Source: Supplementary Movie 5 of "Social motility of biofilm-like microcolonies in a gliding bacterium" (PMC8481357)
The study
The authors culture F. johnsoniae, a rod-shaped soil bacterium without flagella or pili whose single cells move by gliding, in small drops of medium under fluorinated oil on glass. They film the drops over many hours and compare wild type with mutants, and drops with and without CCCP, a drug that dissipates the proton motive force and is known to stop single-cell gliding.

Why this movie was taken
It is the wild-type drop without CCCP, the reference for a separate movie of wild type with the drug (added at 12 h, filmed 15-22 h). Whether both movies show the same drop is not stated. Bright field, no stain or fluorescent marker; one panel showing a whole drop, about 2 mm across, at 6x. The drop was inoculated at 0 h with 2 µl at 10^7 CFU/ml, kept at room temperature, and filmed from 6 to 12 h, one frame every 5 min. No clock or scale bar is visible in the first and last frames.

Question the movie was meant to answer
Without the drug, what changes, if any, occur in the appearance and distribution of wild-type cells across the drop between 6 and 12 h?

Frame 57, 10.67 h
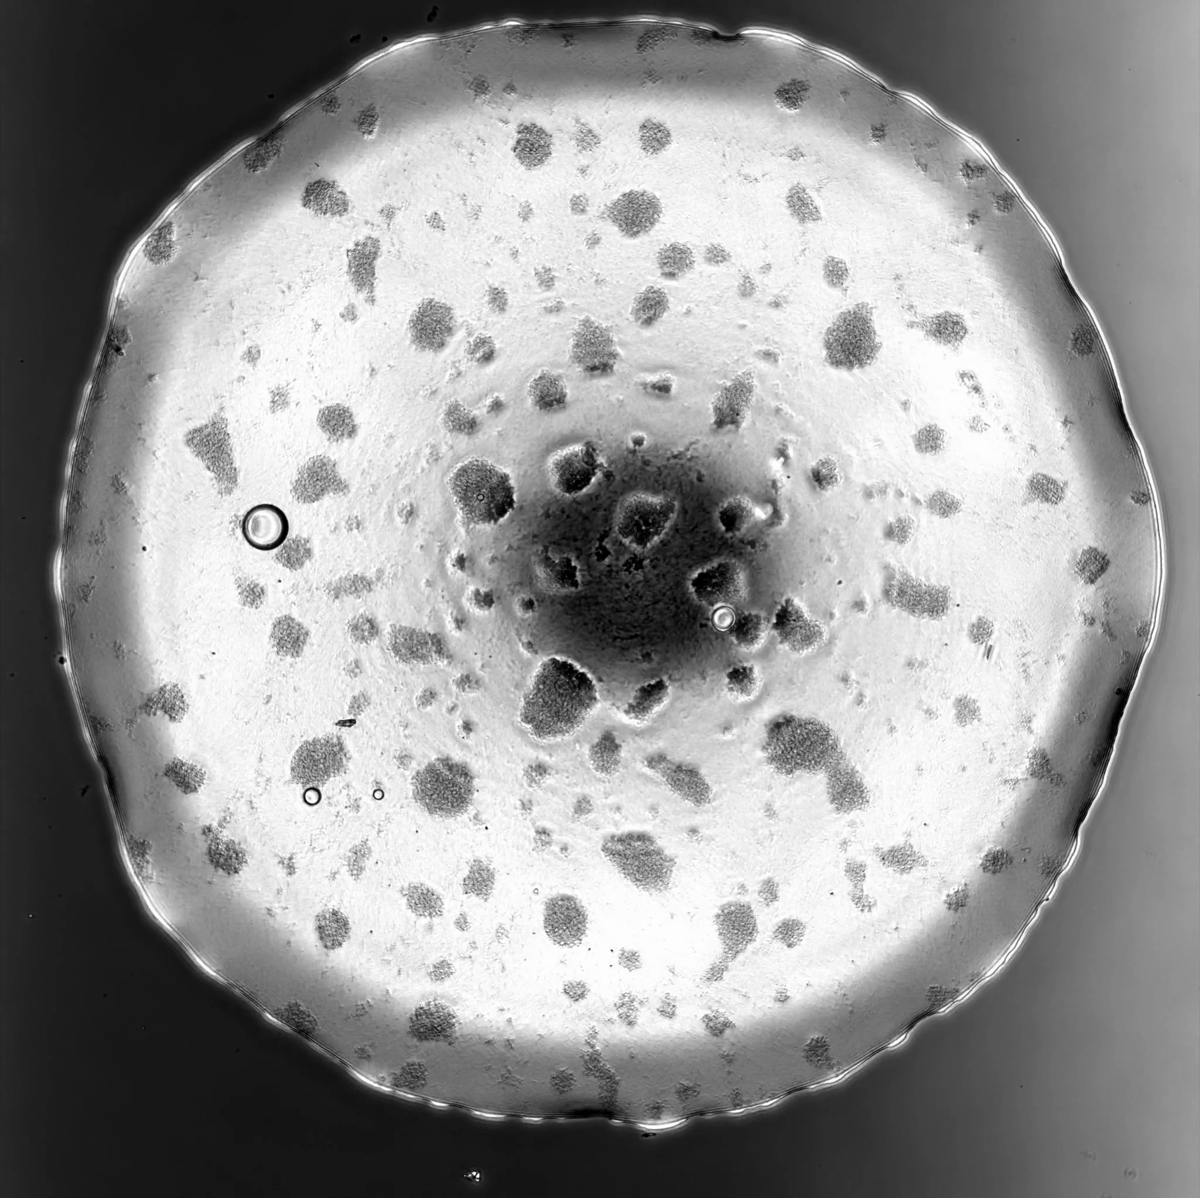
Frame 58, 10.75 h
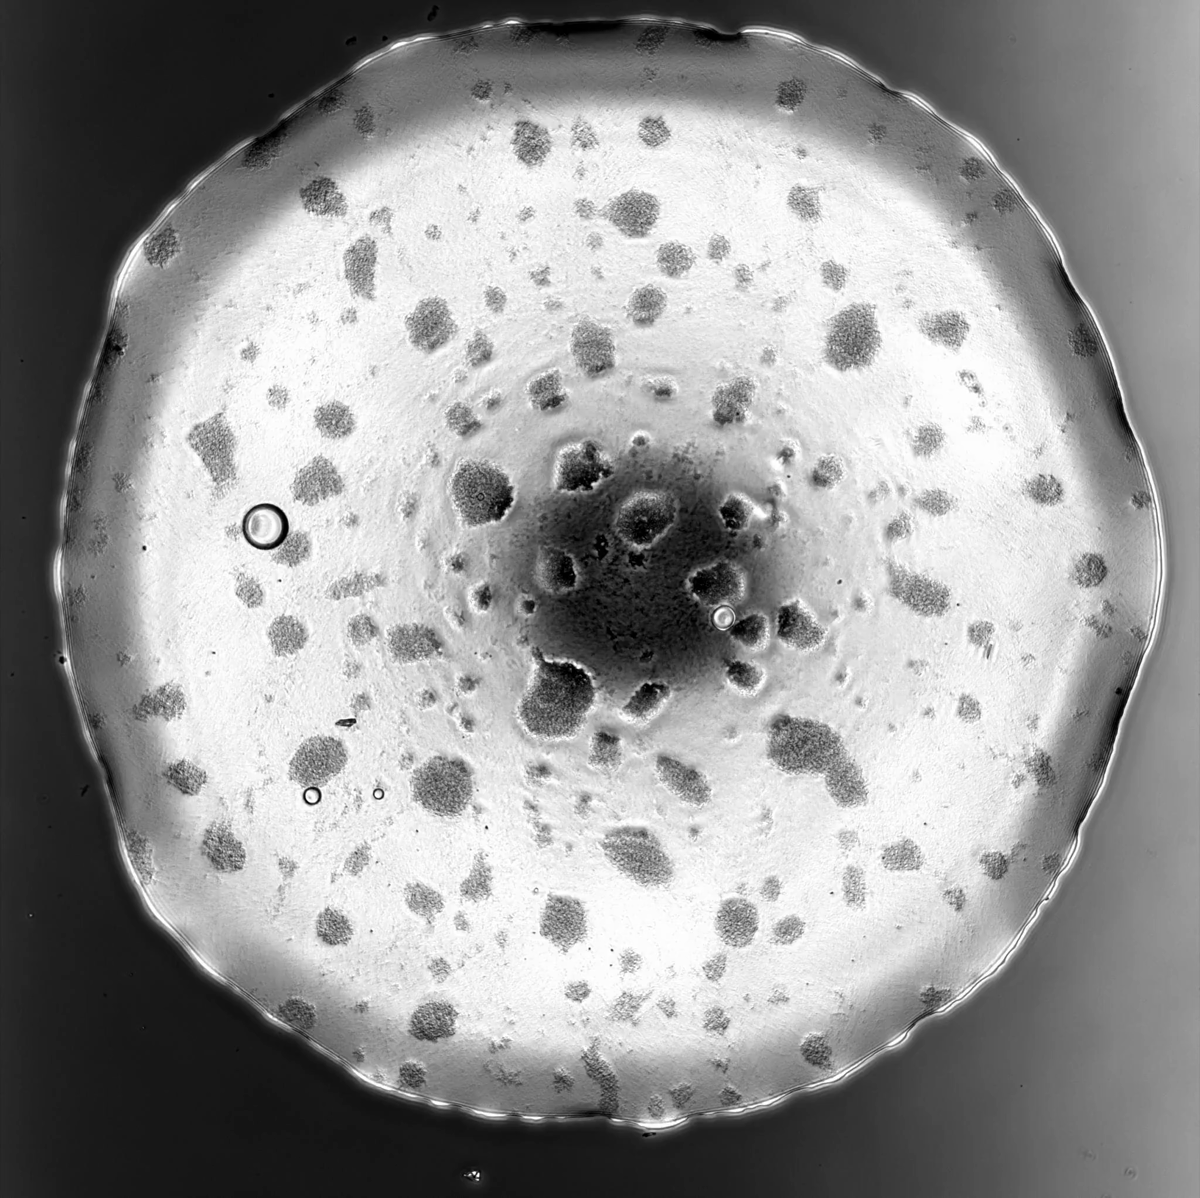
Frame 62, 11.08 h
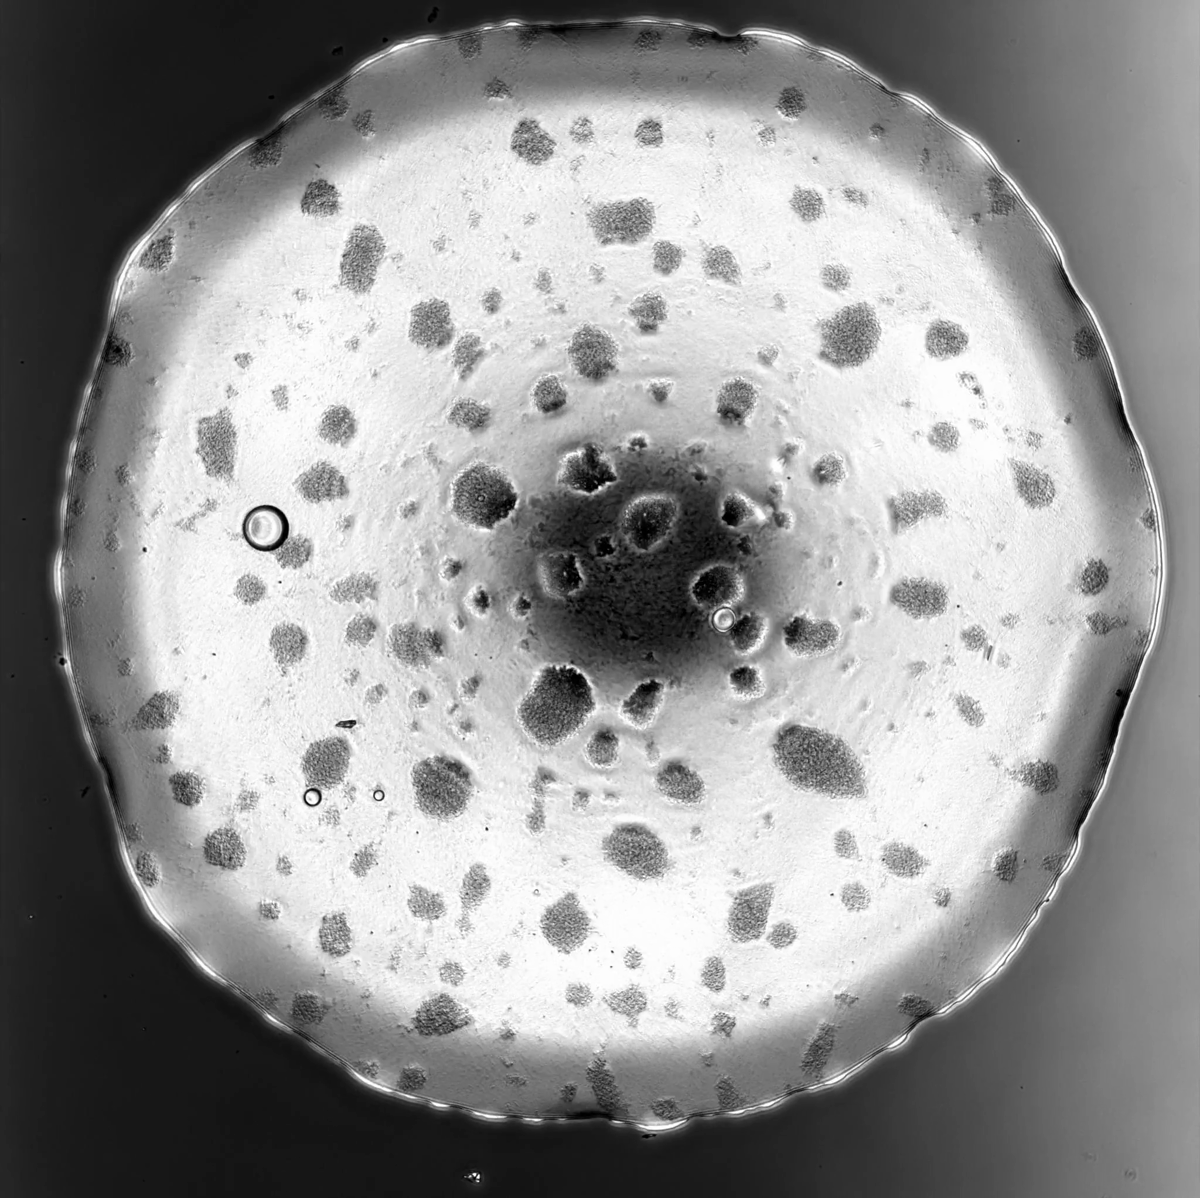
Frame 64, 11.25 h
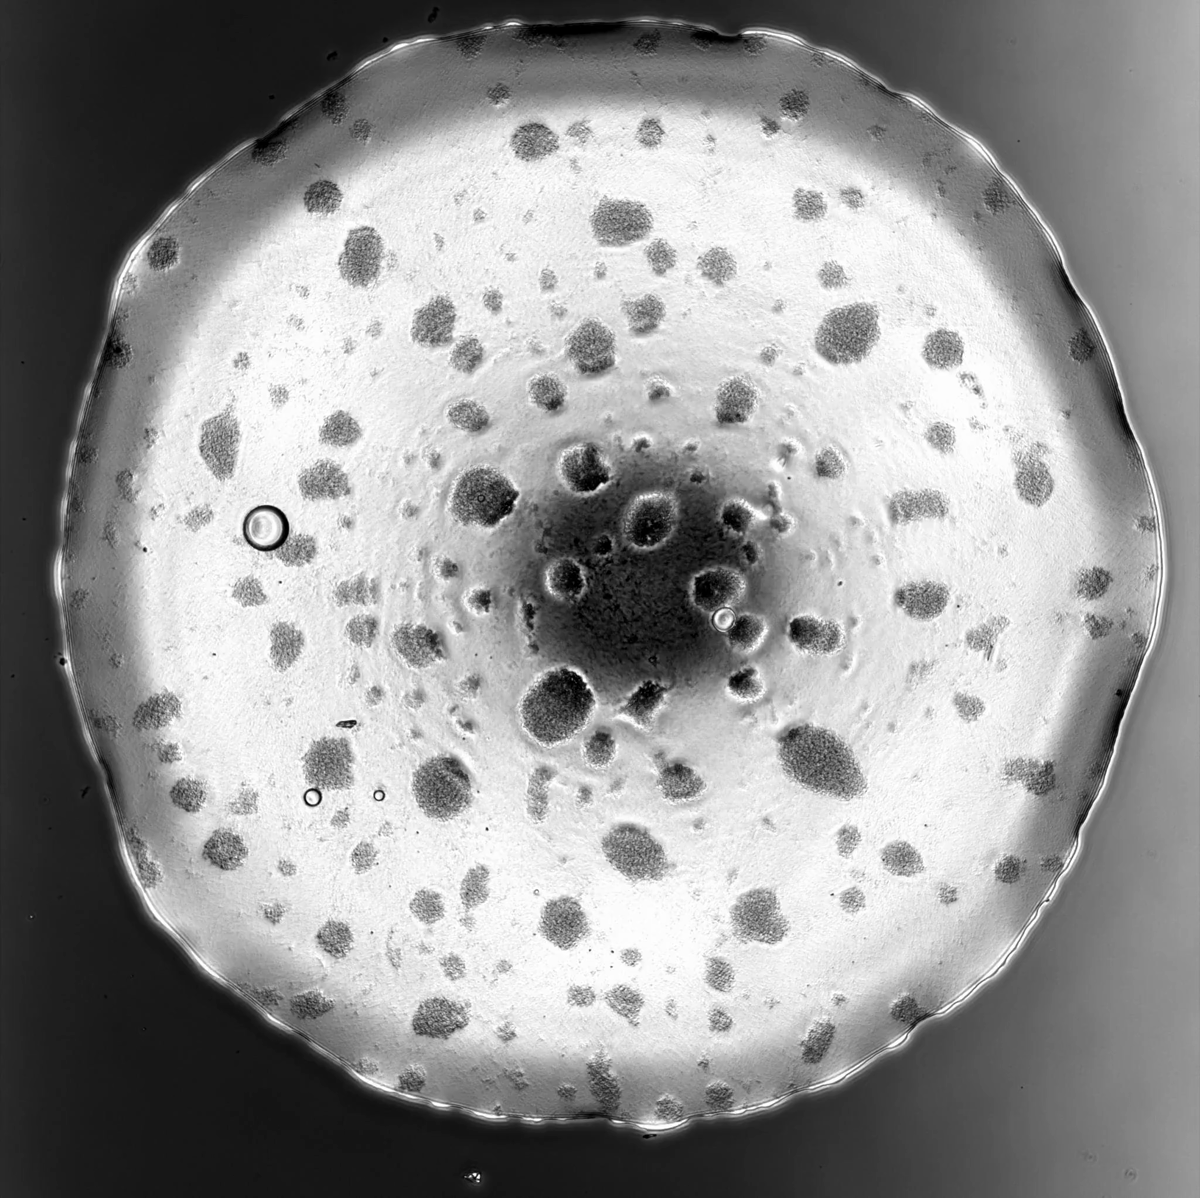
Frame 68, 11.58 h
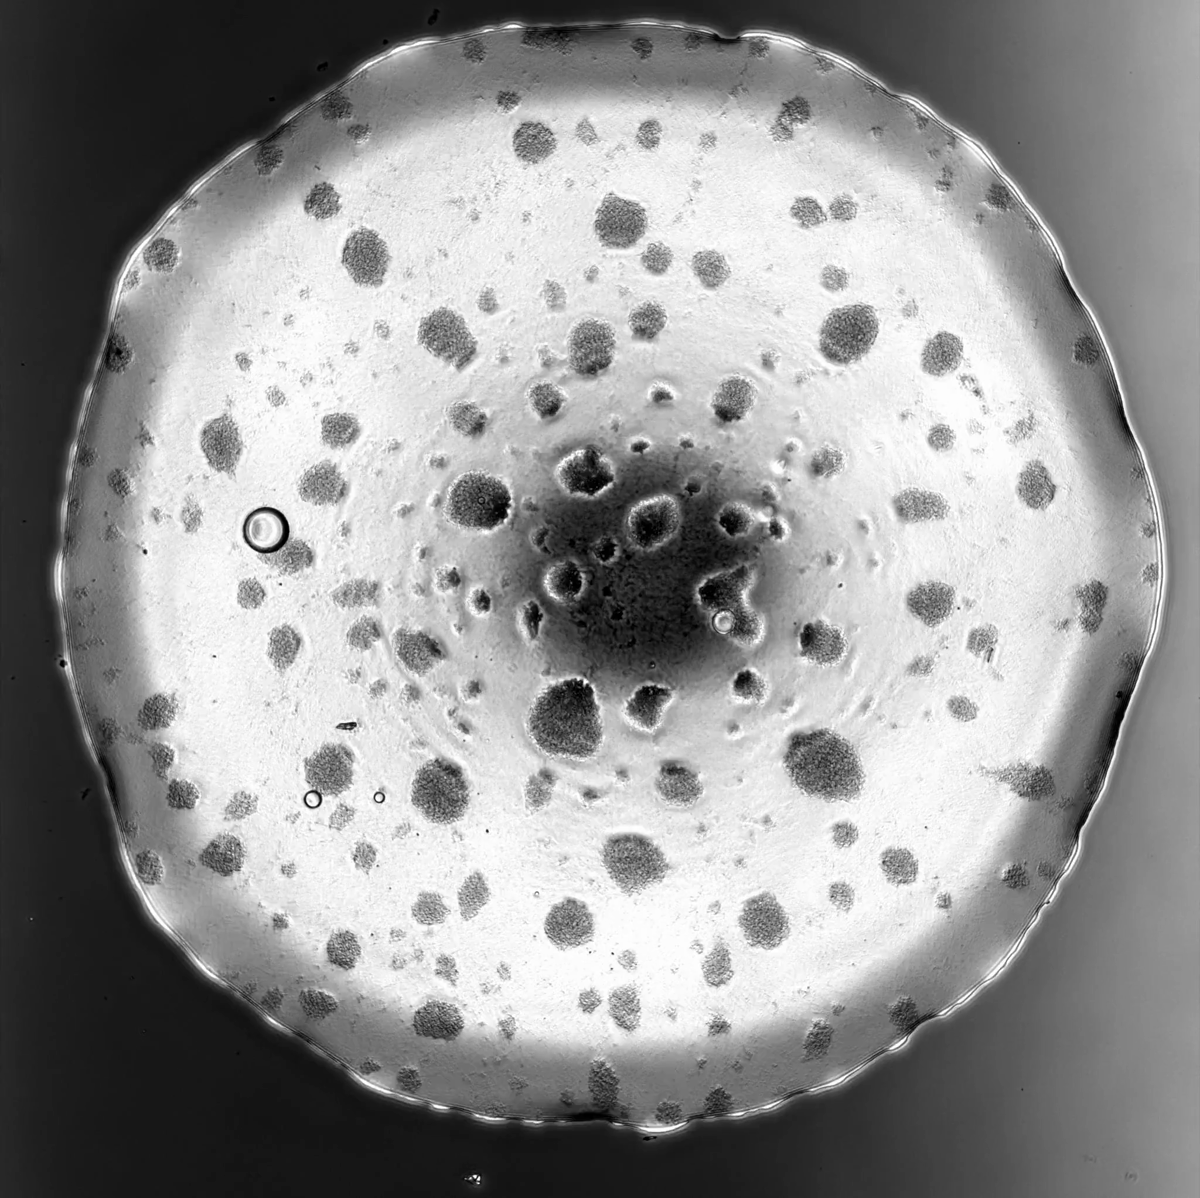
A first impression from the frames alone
The same two clusters touch and part repeatedly before they fuse. The large cluster puts out a horn toward the small patch at 10.75 h, loses it by 10.83 h, makes contact again at 10.92 h and is apart at 11.08 h. The patch is still separate at 11.33 h, becomes a lobe by 11.42 h and is absorbed by 11.58 h. The pair below and right of the centre also nearly touched and parted around 9.25-9.50 h. A passive liquid would normally coalesce once a bridge widens. Repeated failure suggests a threshold: enough cells must bridge, or adhesins or matrix must bind, before fusion is committed. Cells gliding out of the edge could be making these bridges.

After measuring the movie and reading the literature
Clusters stay apart, then fuse once
In every five-minute frame measured from 10.75 to 11.25 h, the two bacterial clusters said to touch and part were still separate, and they then fused once; a different, looser pair in the same drop seemed to bridge briefly and separate.

Tests that were missing come first. The threshold idea needs bridge width against outcome in many pairs, high magnification, and CCCP at the moment of contact. None could be run here.

Wild-type F. johnsoniae microcolonies in this drop draw together and fuse. The first reader saw a large body and a small patch meet at 10.75 h, part, meet at 10.92 h, part, and fuse at 11.4-11.6 h.

The early meetings are not in the pixels. In 7 of 7 frames from 10.75 to 11.25 h a halo and grey gap lie between the bodies. The brightest point that any path between them must cross, with 0 as body and 1 as background, was 0.79 and 0.85 at the claimed contacts and 0.82 and 0.79 at the claimed partings. At the true fusion it fell to 0.65, 0.34, 0.09 and 0.05, so the measure does detect contact. The gap was 22.5 and 18.6 px at the claimed contacts, roughly 33-40 um, and closed through 15.9 and 9.3 px to zero. The ending as described is right.

Two measurements go against a simple picture: the barrier dips to 0.67 at 10.58 h with the bodies 31.6 px apart, and the gap wavers by about 4 px. Neither matches the claimed times or is a contact.

The second pair drew back slightly at 9.42 h (0.56 to 0.61), bridged by 9.50 h and fused.

One other pair is a believable contact and parting. Two loose bodies bridged at 9.33 h and 9.50-9.67 h, parted at 9.75 h, rounded and stayed apart to 12 h. The bridge was weak at fine smoothing, so overlap of scattered cells is a live alternative. The other survey hits were at the bubble or dark centre, apart from one not viewed. In Movie 1, a narrow neck lasted over an hour before a full merge, though segmentation scored one split in it; two further Movie 1 candidates were not checked.

The paper treats merging and splitting as ordinary events and reports that CCCP freezes touching microcolonies as chains, hinting that merging needs the proton motive force. Those chains persist in Movie 6.

Seen: one approach and one fusion of the named pair. Untested: any mechanism, contacts under 5 min, and single-cell bridges. The survey excluded the dark centre and this pair. The named event did not happen as described.

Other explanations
(1) Repeated bond making and breaking with a fusion threshold: about 2% for this pair. Needs bridge width against outcome over many pairs, high magnification, and CCCP at the moment of contact; none could be run from these movies. (2) Invisible bridges of a few cells: about 3%; single cells lie between bodies in the 60x mutant movie, but nothing here darkens the gap at the claimed times. (3) The loose pair at (568,375): transient bridge through loosely packed cells, then compaction (65%, inferred from texture and later rounding); overlap of scattered cells with no bond (30%, favoured by the weak barrier at sigma 1.5); adhesin or cell-number threshold (5%, untested). (4) Narrow bridges always break: a neck in Movie 1 was present in the frames viewed from about 53 to 66 (over an hour) and was a full merge by frame 73, although segmentation scored it as one split at frame 55. One case against.

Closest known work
PMC8481357 (source; the only paper opened, by passages): same organism and drops, merging and splitting as routine classes, merging held to need the proton motive force; no analysis of failed contacts in what I read. Its introduction says small P. aeruginosa microcolonies merge and split by type-IV pili (its reference 9, not opened or found in search). Not opened, abstracts listed only: PMC8132470 and PMC4565587 (Neisseria aggregation driven by pili, not gliding); PMC12654066 (simulated copper films; repeated contact before coalescence in a passive liquid, so repeated contact would not rule out a liquid). Nothing is left as new for the named pair; for the loose pair only the timing of one brief bridge.

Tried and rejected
A check gave no output. A check included the dark centre and rim, where large false objects made most splits; repeated without them, which also excludes the named pair and cuts into the second pair. Repeated merge/split at (280,534) is the bubble with a cluster beside it. Movie 1's automatic hit at (601,362) is a neck that narrows but persists to a full merge. Movie 1 hits at (581,377) and (404,741), and the main-movie split at (732,934), remain unchecked. Movie 7 had too few events.

